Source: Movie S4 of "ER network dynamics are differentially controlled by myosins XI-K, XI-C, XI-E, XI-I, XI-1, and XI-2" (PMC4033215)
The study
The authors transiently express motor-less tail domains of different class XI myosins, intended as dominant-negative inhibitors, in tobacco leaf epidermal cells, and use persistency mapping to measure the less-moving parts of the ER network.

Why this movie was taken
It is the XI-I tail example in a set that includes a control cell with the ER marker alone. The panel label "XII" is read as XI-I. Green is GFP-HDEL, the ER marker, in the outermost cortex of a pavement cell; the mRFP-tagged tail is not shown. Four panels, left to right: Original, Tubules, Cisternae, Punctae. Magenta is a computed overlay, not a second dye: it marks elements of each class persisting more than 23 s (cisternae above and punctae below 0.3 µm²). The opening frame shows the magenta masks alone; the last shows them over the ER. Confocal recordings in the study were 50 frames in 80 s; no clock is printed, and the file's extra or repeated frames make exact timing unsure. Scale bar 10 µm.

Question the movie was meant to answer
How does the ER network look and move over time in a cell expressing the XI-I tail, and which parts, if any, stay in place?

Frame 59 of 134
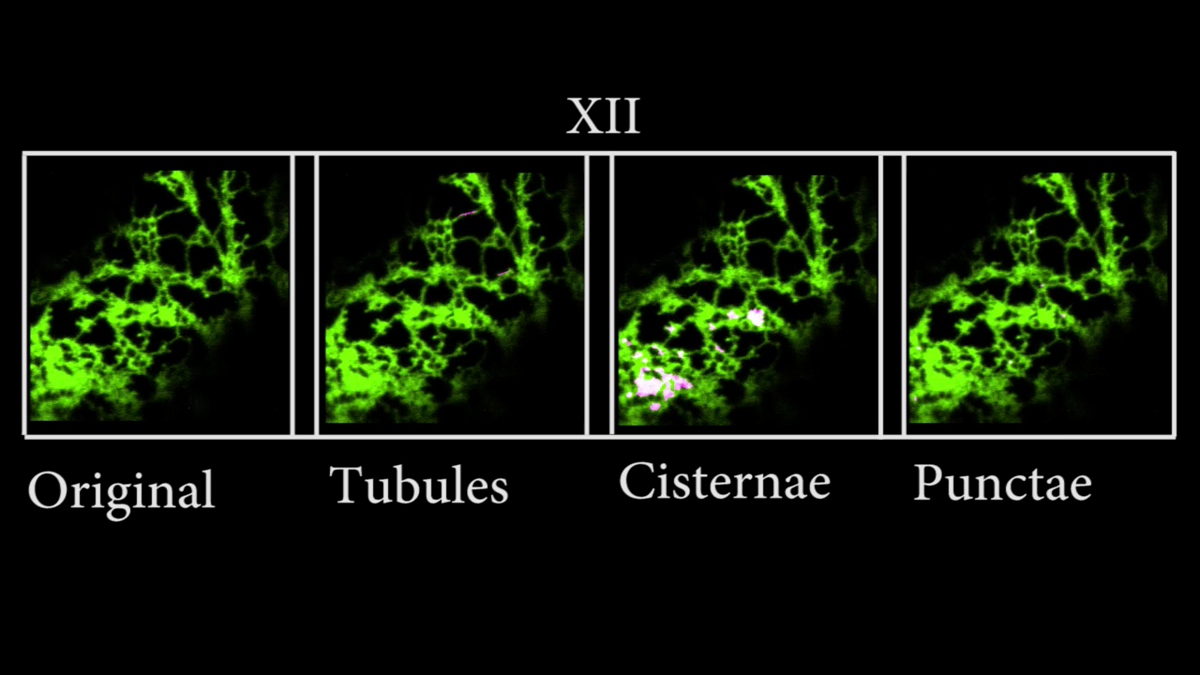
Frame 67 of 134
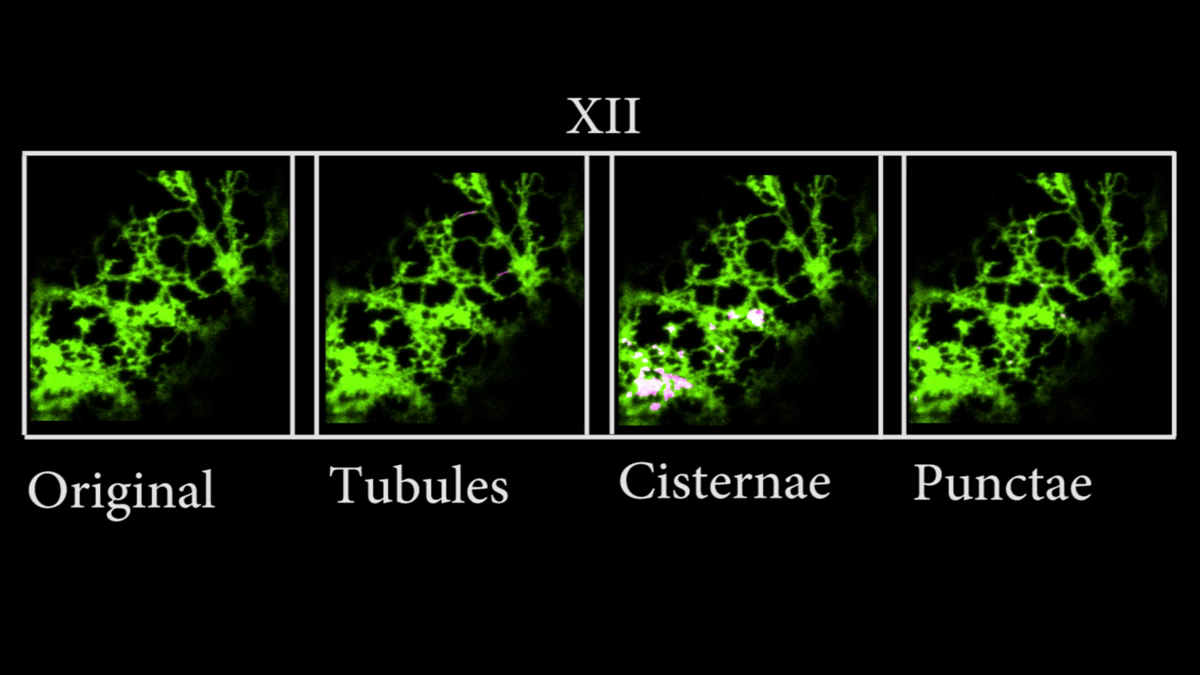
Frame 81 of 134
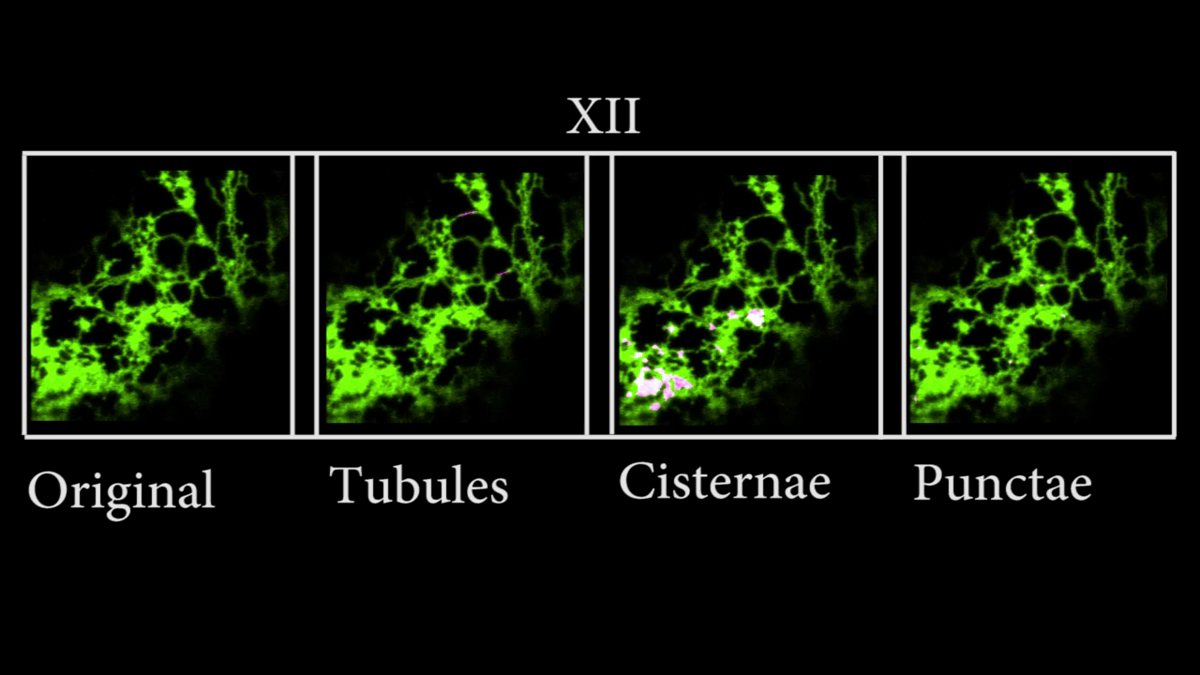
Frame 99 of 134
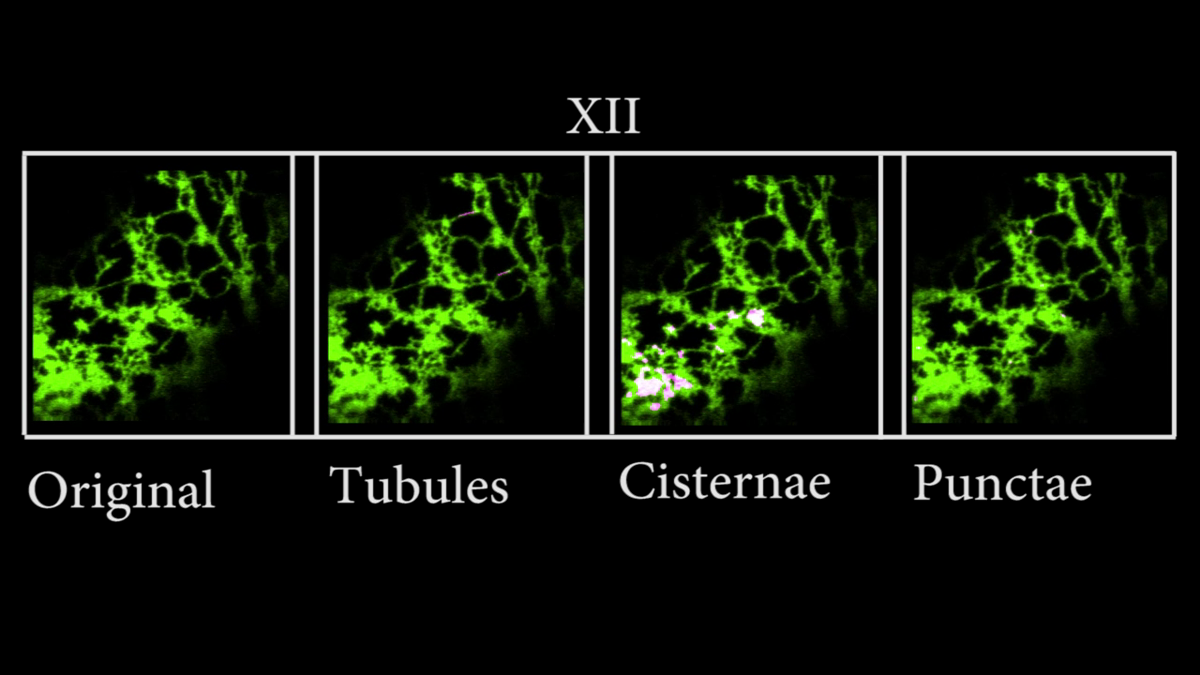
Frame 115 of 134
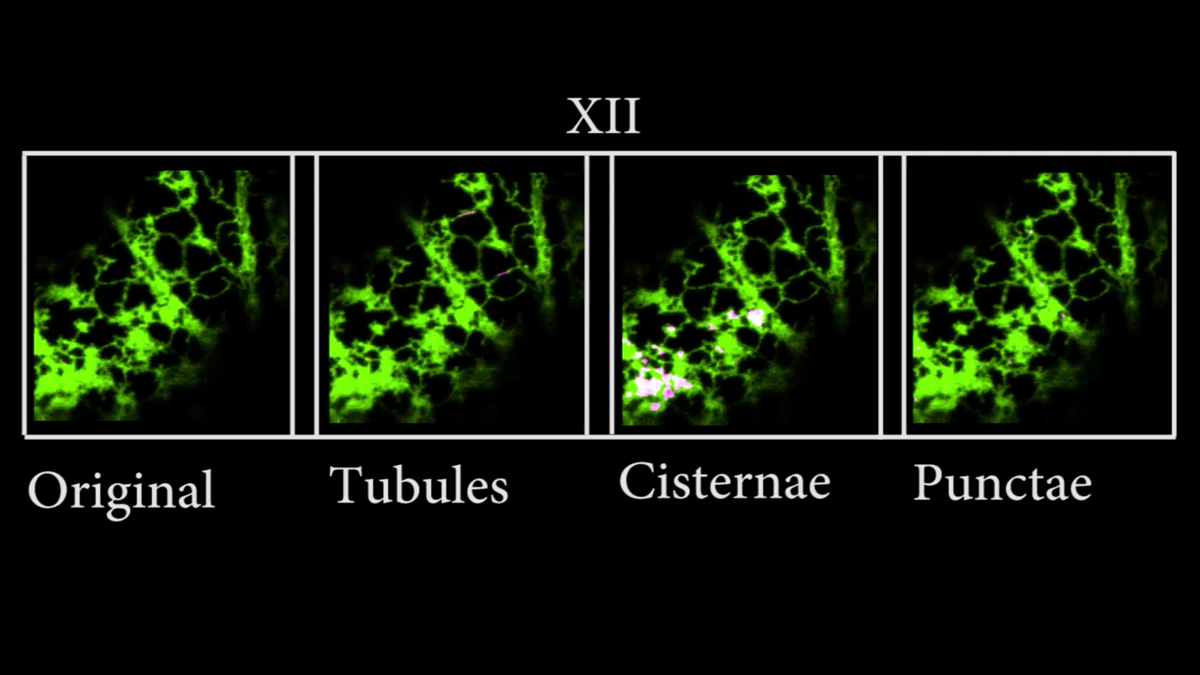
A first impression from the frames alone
Swellings moving down one arm stop at a branch point, where a small triangular sheet is left. Seen: in frames 59-67 and again in 81-99 the upper arm thickens then empties as a bulge builds at the branch point. After the second event the arm below thins and a small triangular sheet remains at the junction (frames 102-121). Inference: a junction may act as a trap where arriving membrane or lumen is stored, so repeated pulses could seed a new sheet from a three-way junction. Whether membrane or luminal GFP-HDEL moves is unknown. Local sliding of tubules into the junction is the main alternative.

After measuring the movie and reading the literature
Endoplasmic reticulum branch point fills in steps
At one branch point in one tobacco leaf cell, the endoplasmic reticulum brightened in steps after the strand above it thickened (3 of 4 such thickenings), but its small sheet began when an existing ring of tubules closed, so trapping of moving material by the branch point is not shown.

Photoactivation, a membrane marker and an actin channel are needed to show that a junction traps arriving material. None exists here, and the tests that could be run came out mixed. What follows concerns one branch point in one cell.

The first reader saw swellings come down an ER strand, stop at a branch point and leave a triangular sheet. The order of events is partly there. Of four sudden thickenings of the arm just above the branch, three (starting at frames 59, 81 and 121) were followed by a clear rise at the branch; the one at 87 was not. Only three of six peaks of the upper bulge were followed by such a rise. The pattern survives moving the boxes, and beats all but 4% of circular shifts, but that test was chosen afterwards. Smooth lag correlations were not significant, and the boxes gain signal together rather than exchanging it. Branch signal averaged 40 before frame 57, 60 at 63-73, 51 at 79-83 and 66 at 85-121, so the first load leaked and the second mostly stayed. Drift, overall fading and scaling do not explain this.

The history of the sheet differs from the reader's. An open ring of tubules stands at the branch in the frames viewed from 37 to 59 and fills at 61-65 as the arm thickens onto it. A triangular sheet exists at 65-81, before the second swelling. That swelling enlarged a sheet and did not seed it. In the third rise a thin second tubule reaches the branch at 117-119, thickens, and merges with it at 123-125. Both are close to the reader's own alternative of tubules sliding in.

A control cell has a branch that keeps a sheet after its strand thins, but after brightness correction an earlier passing rise is nearly as large. I count it as one uncertain repeat in four movies opened, so nothing here can be tied to the XI-I tail.

The authors' mask excludes this branch. Figures 1, 3, 6, 7 and S4 do not show the event. The paper names sliding, junction formation and polygon filling as hard to quantify; a related review describes rings accumulating at junctions and polygons filling. What is left is a timed single example. Seen: order, ring closure, stepwise signal. Untested: cause and what moves. Ordinary remodelling is the likeliest reading; a leaky ratchet is possible.

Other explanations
1. Pulsed delivery along the arm, partly kept by the junction (the reader's trap), about 0.25. For: 3 of 4 arm jumps followed by a node gain, robust to box shifts; plateau after frame 85. Against: 3 of 6 bulge peaks had no such gain; the first load fell from 64 to 50 by frame 83; no mass balance; lag tests fail.
2. Luminal GFP-HDEL redistributing with no new membrane, about 0.08. For: luminal marker. Against: a hole closes and edges move. Not testable here.
3. Focus, depth or display effect as main cause, about 0.07. For: a 2-3 µm section and some blur in the lower strand. Against: thin neighbouring tubules stay sharp, overall brightness flat.

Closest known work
Nearest, PMC5216105 (opened by passages; review from overlapping authors): tubules slide to form three-way junctions and closed polygons; without final ring closure rings accumulate at junctions and add to persistent cisternal size; 'default' polygon filling; Fig. 2 legend has a filled cisterna and a polygon tubule that becomes partly cisternal in a myosin triple mutant. Same: rings and filled sheets at junctions. Left as new: one timed case of stepwise filling after strand thickening.
PMC6055799 (opened by passages): three-way junctions are small triangular sheets with concave edges. Same shape; no time course in the passages read.
PMC6395764 (opened by passages): cisternal flecks may be remnants of polygons; streaming and tubule bulges. No junction retention in the passages read.
PMC5853952 (opened by passages): a few cisternae at three-way junctions. No pulses in the passages read.
PMC11643642 (abstract only): proposed luminal transport by contracting tubules. PMC7094074 (abstract only): classes of plant ER movement.

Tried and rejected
First kymograph on a narrow line partly missed the arm; replaced by boxes and a row-sum kymograph. Lag correlations against surrogates: not significant. Closed-hole count: caught the hole only at frame 55, though it is visible from 37 to 59; replaced by the core-darkness measure. That measure also falls again at 83, 111 and 117-123, when the sheet moves or changes shape, so it is not a pure hole count. Front tracking gave no dependable speed. New-sheet screening across movies uses one brightness cut and is descriptive only. The control comparison weakened after brightness correction, because an earlier transient rise nearly equals the later one. One measure in the control also runs the other way from a retained load: its node fell to 42.2 at 105-117 before the last value of 52.4.

